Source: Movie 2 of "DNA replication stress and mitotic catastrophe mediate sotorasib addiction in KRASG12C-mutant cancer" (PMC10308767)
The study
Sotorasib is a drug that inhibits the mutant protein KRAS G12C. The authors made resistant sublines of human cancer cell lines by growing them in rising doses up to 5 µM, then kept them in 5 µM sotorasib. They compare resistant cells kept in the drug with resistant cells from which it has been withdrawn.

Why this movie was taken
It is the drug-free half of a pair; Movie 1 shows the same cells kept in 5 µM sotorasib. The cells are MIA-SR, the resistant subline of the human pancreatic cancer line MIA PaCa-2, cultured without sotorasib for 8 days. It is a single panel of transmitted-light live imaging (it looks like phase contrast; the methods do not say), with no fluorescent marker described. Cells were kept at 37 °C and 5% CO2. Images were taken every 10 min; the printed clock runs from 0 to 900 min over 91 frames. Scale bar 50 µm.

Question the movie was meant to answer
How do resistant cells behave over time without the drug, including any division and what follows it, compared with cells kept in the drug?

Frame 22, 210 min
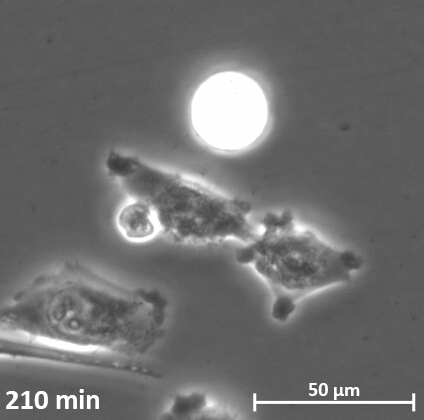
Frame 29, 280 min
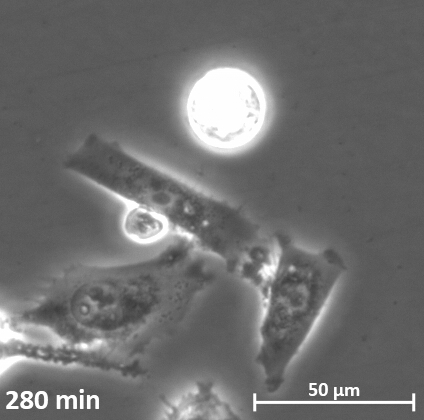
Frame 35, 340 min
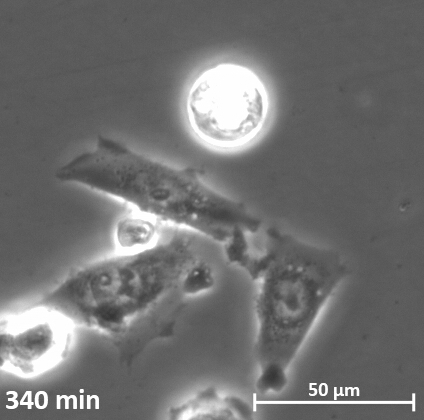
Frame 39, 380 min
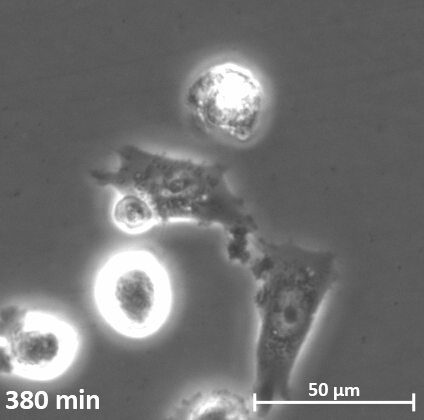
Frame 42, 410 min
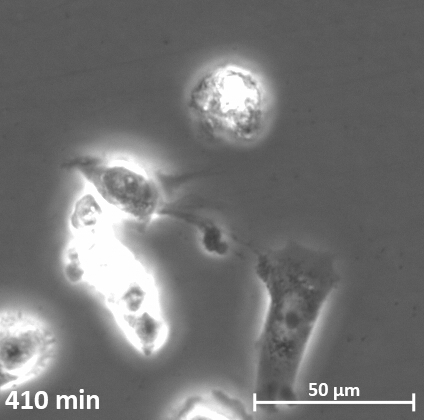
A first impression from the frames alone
Both sisters respread, polarise and then fail about four hours apart, while both daughters of a neighbour stay spread. Frames show that both first-division daughters are flat by 210 min with visible nuclei. One then contracts at 390-410 min and the other at 640-650 min. Each goes through reversible blebbing, becomes a quiet refractile body and does not respread by 900 min. The neighbour's two daughters share the dish and remain spread for about 8 h after their own cleavage. Established knowledge: sister cells can share inherited damage, signalling state or death-protein levels, which gives correlated but unsynchronised fates. Inference: the decision to fail may have been set in the mother or during her roughly 100 min rounded phase, rather than by cytokinesis, which looked successful. Delayed loss of adhesion after normal-looking G1 re-entry differs from death in mitosis. One failing pair and one surviving pair cannot exclude chance, and cell death is not shown.

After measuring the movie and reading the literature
Both daughters flatten, then round up hours apart
After one drug-resistant cancer cell deprived of its drug divided, its two daughters flattened normally, then rounded up about four hours apart and stayed round to the end of the film, while the two daughters of one neighbouring cell stayed flat.

First, the limit: the claim that the mother fixed her daughters' fate cannot be tested here. It needs many lineages compared with unrelated cells, long drug-kept controls and death or damage markers. The film has two divisions: one pair fails, one survives. If any two of four daughters fail, they are sisters one time in three.

What is seen is real. A resistant pancreatic cancer cell, eight days without sotorasib, rounds at 40 min and cleaves at 140 min. Both daughters are flat by 210 min with visible nuclei. One rounds at 410-430 min, the other at 640-650. Both bleb for hours and neither respreads by 900 min. The neighbour's two daughters exceed the rounding threshold in 0 of 40 frames from 510 min; the failing sisters do so in 40 and 26.

Some wording goes too far. Sister 2 becomes only partly still, and both sisters remain refractile at the end, so death is inferred. A strand joins them until about 450 min, so completed cytokinesis is not shown. The surviving pair is joined too.

The mother's 100 min rounding, against about 20 min in the neighbour and 60 min in drug-kept Movie 1, fits an inherited mitotic problem. Against it, a drug-kept cell of another line stays round 140 min and both daughters spread, one later lost from view. The same sequence appears in 0 of 3 other movies. But the drug-kept films end 210-310 min after cleavage, before sister 2's time, so they test absence weakly. In drug-free Movie 4 the products never respread.

The best account is the authors': withdrawal overactivates ERK, damages DNA, disturbs mitosis and kills through caspases. Not everything lines up: two of four drug-free daughters stay flat, and the MEK inhibitor's effect on nuclear bridges is not significant in Fig. 5C. ERK-driven rounding without death also remains possible.

Fig. 4D already shows this lineage, with arrows on both daughters, one round by 420 min and the other between 640 and 800. The text reports 'frequent death of daughter cells'. Fig. S5 could not be displayed. The nearest outside paper found sisters sharing fate about 80% of the time under cisplatin, not explained by proximity. Only the withdrawal setting would be new, resting on one failing pair. Interest is low.

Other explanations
These are not mutually exclusive, so the figures do not sum to 100%.
1. Two unrelated failures in a population with high baseline death (about 50%). For: one-in-three coincidence; a dead-looking cell and another rounded cell at lower left in the same small field; onsets about 4 h apart. Against: nothing decisive at 2 pairs.
2. ERK-driven interphase rounding without death (about 20%). For: the paper describes gradual rounding on withdrawal and cites myosin-dependent rounding by RAS/MEK/ERK, Fig. 2B; both sisters still refractile. Against: hours of blebbing, vacuoles, no respreading.
3. Local trigger for sister 1 (about 15%). For: the top cell loses refractility at 370-380 min and the neighbour rounds and divides against sister 1 at 380-410, just before it contracts. Against: sister 2 rounds 4 h later with no such event seen; the neighbour's 2 daughters are close by and stay flat.
4. Persistent bridge or incomplete abscission (about 15%). For: strand to about 450 min; nucleoplasmic bridges rise on withdrawal, Fig. 4E. Against: 2 of 2 pairs have a long-lived strand but only 1 fails; phase images cannot show DNA in it.
5. A second mitosis (under 5%). Against: 4.5-8.5 h after cleavage, irregular blebbing, no division by 900 min.
6. Imaging artefact or phototoxicity (under 5%). Against: opposite fates in one field, steady background.

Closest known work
PMC10308767 (opened; source): same lineage and event in Fig. 4D; no lineage statistics.
PMC6299096 (opened), nearest outside paper: colon cancer cells in cisplatin; sisters share death or survival about 80% of the time against about 53% expected; times to death correlate (rho about 0.64, 93 pairs); physical proximity does not explain it. Same: shared sister fate with unequal times. Differs: drug added, not withdrawn; large sample. Left as new: only the setting, KRAS-inhibitor withdrawal, on 1 failing pair.
PMC12469175 (opened in part): lineage-correlated fates under drug; differs in drug and line.
PMC9684561 (opened, keyword search for live imaging found no match): MEK-inhibitor addiction in lung cancer.
Seen only as search results, not opened: PMC6303304 (sister correlations in division and apoptosis timing), PMC12550545 (mitotic duration and later fate), PMC6497655 (MEK-inhibitor addiction), PMC7614879 (Ras-ERK and respreading).

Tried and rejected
Splice, duplicates or background drift: rejected. Long mitotic rounding as sufficient cause: 140 min rounding in Movie 3 gave 2 of 2 daughters that spread. Strand as the distinguishing feature: in both pairs. Sister 1 disc measure before 390 min: rejected, an attached bright body enters it (up to 713 px at 360 min while the cell is flat). Whole-frame brightness as a control test: usable in Movie 1, spoiled by debris in Movie 3. 'Quiet' end state: full for sister 1, partial for sister 2. Halo brightness as a death readout: rejected, saturated. Movie 4 as a repeat: rejected. Withdrawn from my first draft: that both Movie 3 daughters of the 140 min cell stay spread to the end; one is not traced.

